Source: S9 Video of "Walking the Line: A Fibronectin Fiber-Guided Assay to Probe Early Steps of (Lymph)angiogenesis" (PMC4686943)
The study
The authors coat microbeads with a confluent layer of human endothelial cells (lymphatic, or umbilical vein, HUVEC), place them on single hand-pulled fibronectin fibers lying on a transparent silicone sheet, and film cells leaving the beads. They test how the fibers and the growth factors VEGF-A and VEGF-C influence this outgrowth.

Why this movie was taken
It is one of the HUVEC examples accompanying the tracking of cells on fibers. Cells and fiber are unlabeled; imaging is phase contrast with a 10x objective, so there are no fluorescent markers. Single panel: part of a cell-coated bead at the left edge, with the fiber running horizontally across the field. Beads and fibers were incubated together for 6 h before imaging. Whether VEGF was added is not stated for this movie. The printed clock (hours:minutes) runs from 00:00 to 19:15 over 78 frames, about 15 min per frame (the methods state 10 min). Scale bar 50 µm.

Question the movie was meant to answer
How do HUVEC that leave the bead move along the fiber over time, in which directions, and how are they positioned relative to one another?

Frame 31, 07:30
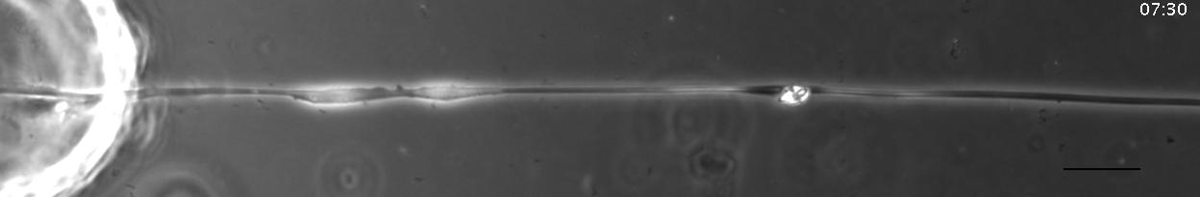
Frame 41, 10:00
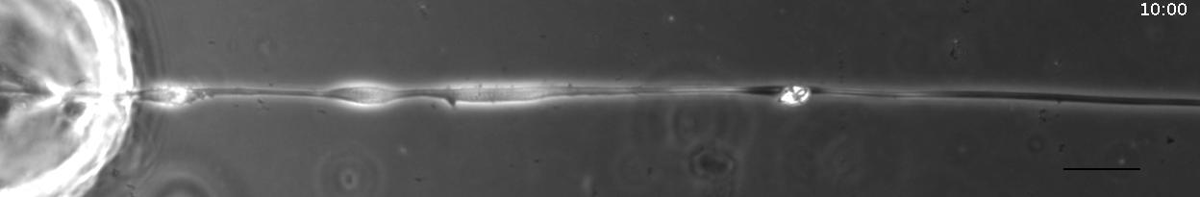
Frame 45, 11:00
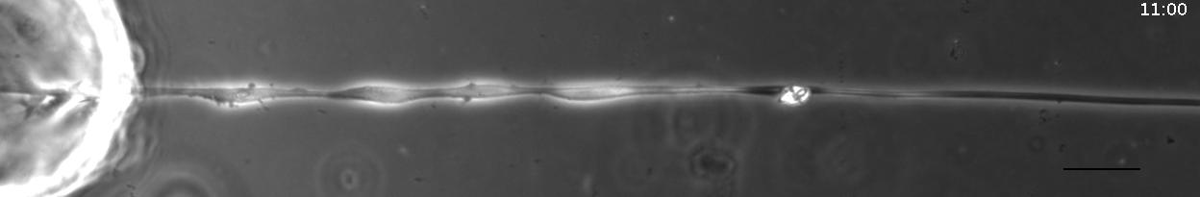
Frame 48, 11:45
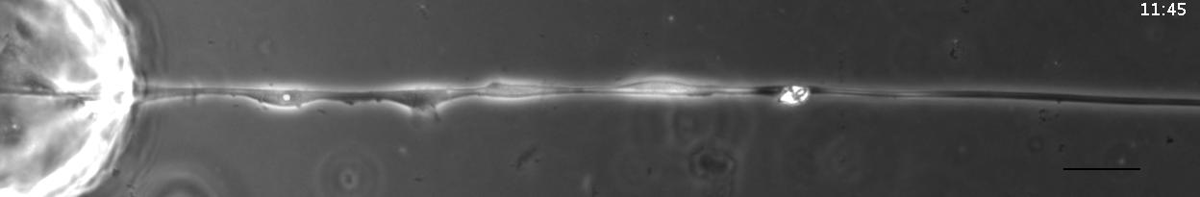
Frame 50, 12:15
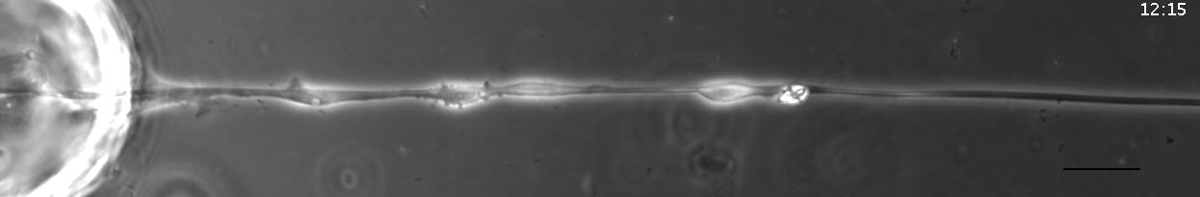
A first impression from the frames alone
Speeds look exchanged across the first merger, so the two cells may have swapped places. Seen: before merging the rear cell moves at nearly 60 µm/h and the front cell at about 30. After the shared outline splits from 10:15, the front bulge moves at about 50 to 60 µm/h, while the rear one first barely moves, then goes at about 25. The outline hides the border for about 1.5 h. Inference: the notes read this as a leader freed by contact, but a fast cell crawling over or around a slow one, each keeping its own speed, fits as well. If so, leader and follower identities in all later notes and tracks are exchanged. A round fiber leaves room for passing on opposite sides.

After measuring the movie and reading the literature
Speeds trade at cell contact; swap not supported
In one encounter, a fast endothelial cell caught up with a slow one on a fibronectin fiber, after which the cell in front moved off fast and the one behind nearly stopped; the shapes fit two cells that met and kept their order somewhat better than two that passed, but no nucleus could be followed to prove it.

The test that would decide this, following nuclei or two colors through the merger, cannot be run on these unlabeled images. What follows rests on one encounter.

Two endothelial cells leave a bead and crawl along one fibronectin fiber. The second is faster and catches the first. Afterwards the cell in front is fast and the cell behind slow, and the first reader asked whether they had changed places.

The speed exchange is real. On the printed clock the rear cell ran at 50.5 µm/h and the front one at 32.1; after separation the front bulge ran at 57.7, while the rear one crept at 5.3 for about an hour and then reached 41.2. Drift is negligible. The fast cell's line, continued through the merger, lands almost on the later front bulge, so the suspicion was fair.

Shape argues against a swap. Summed profiles of two isolated cells lying abreast give a bulge about 63 px wide and 1.45 high. In 6 of 6 frames the merged bulge was at least 91 px wide and at most 1.14 high, matching centers 23-40 µm apart. This test has no known pass as a positive control, and profiles taken after the split predict taller peaks than seen. The leading edge advances as one continuous front, beyond the incoming cell's likely reach. In S11, where nuclei are visible, a follower runs up and pauses, and the nearly stationary leader moves off with order kept; but these are lymphatic cells whose nuclei stay about 60 µm apart. In S4 a HUVEC follower halts behind, yet its leader does not speed up. So the speed trade repeats in 1 of 2 readable encounters.

Evidence for a swap remains: a bright upper band appears to slide past a stationary core, and in S3 one live cell gets past a rounded, blebbing cell. Each cell simply keeping its own speed fails even then, because the slow cell would have to stand still for nearly three hours. I put order kept at about 70% and swap at 20-25%. Whether contact caused the halt or the speed-up is untested.

The paper partly covers this: Fig 7B describes LEC pairs that approach and separate. Endothelial overtaking in sprouts and walk-past on stripes are known. What is left as new is small: one HUVEC case with speeds and a check of order. Leader tracks through mergers carry an identity risk; here the evidence leans towards kept order.

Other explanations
1. Swap (rear cell passes over or around): about 25%. For: straight extrapolation; upper band moving past a stationary core; in S3 1 live cell goes from left (frame 59) to right (frame 61) of a rounded, blebbing cell. Against: no sampled frame shows alignment (0 of 6), so both would have to stretch or shift by about 70 px inside one 15 min gap; one continuous leading edge. The reader's form, each cell keeping its own speed, fails: under a swap the slow cell would sit at about 476-485 from frame 34 to 45 instead of moving at 32 µm/h.

2. Front cell sped up by itself, coincident with contact: not separable with one event; a sub-case of order kept.

3. Artefact (drift, static speck, display scaling): about 5%. Background stable, tracks continuous, speck recognised and not used.

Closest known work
Nearest: PMC4686943 (opened), Fig 7B/S11: LEC pair distance shortens then lengthens on the same fibers. Left as new: only that one HUVEC pair does this at closer range with speeds measured, plus a shape check of order.
PMC6594931 (opened, passages): endothelial overtaking and tip replacement in mouse aortic sprouts by nuclear tracking. Same phenomenon as the swap reading; sprouts rather than a single fiber.
PMC5161303 (opened, passages): model of two-cell collisions on stripes: reversal, sticking, walk-past, chaining; cites about 2% walk-past for neural crest. Same outcome classes; flat stripes, other cells.
PMC3773336 (not opened, abstract): 1D micropattern collision assay.
PMC4654812 (not opened, abstract): simulated tip overtaking as a side effect of sprouting.

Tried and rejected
Brightness as identity marker: front bulge is brighter after the split (1.04-1.25 against 0.65-0.77 before), but normalised brightness also rises along the fiber (later cells about 1.0 at x=500-620), so it does not identify cells. Granule tracking: the only persistent speck is static dust. Two-Gaussian fits: degenerate, amplitudes hit bounds. Upper/lower contour kymographs: no clean crossing track. Extrapolation alone: the two predictions differ by only 22-26 px at frames 42 and 49, so it cannot decide. First crops missed the fiber and were discarded. S4 body peaks are noisy for the follower.

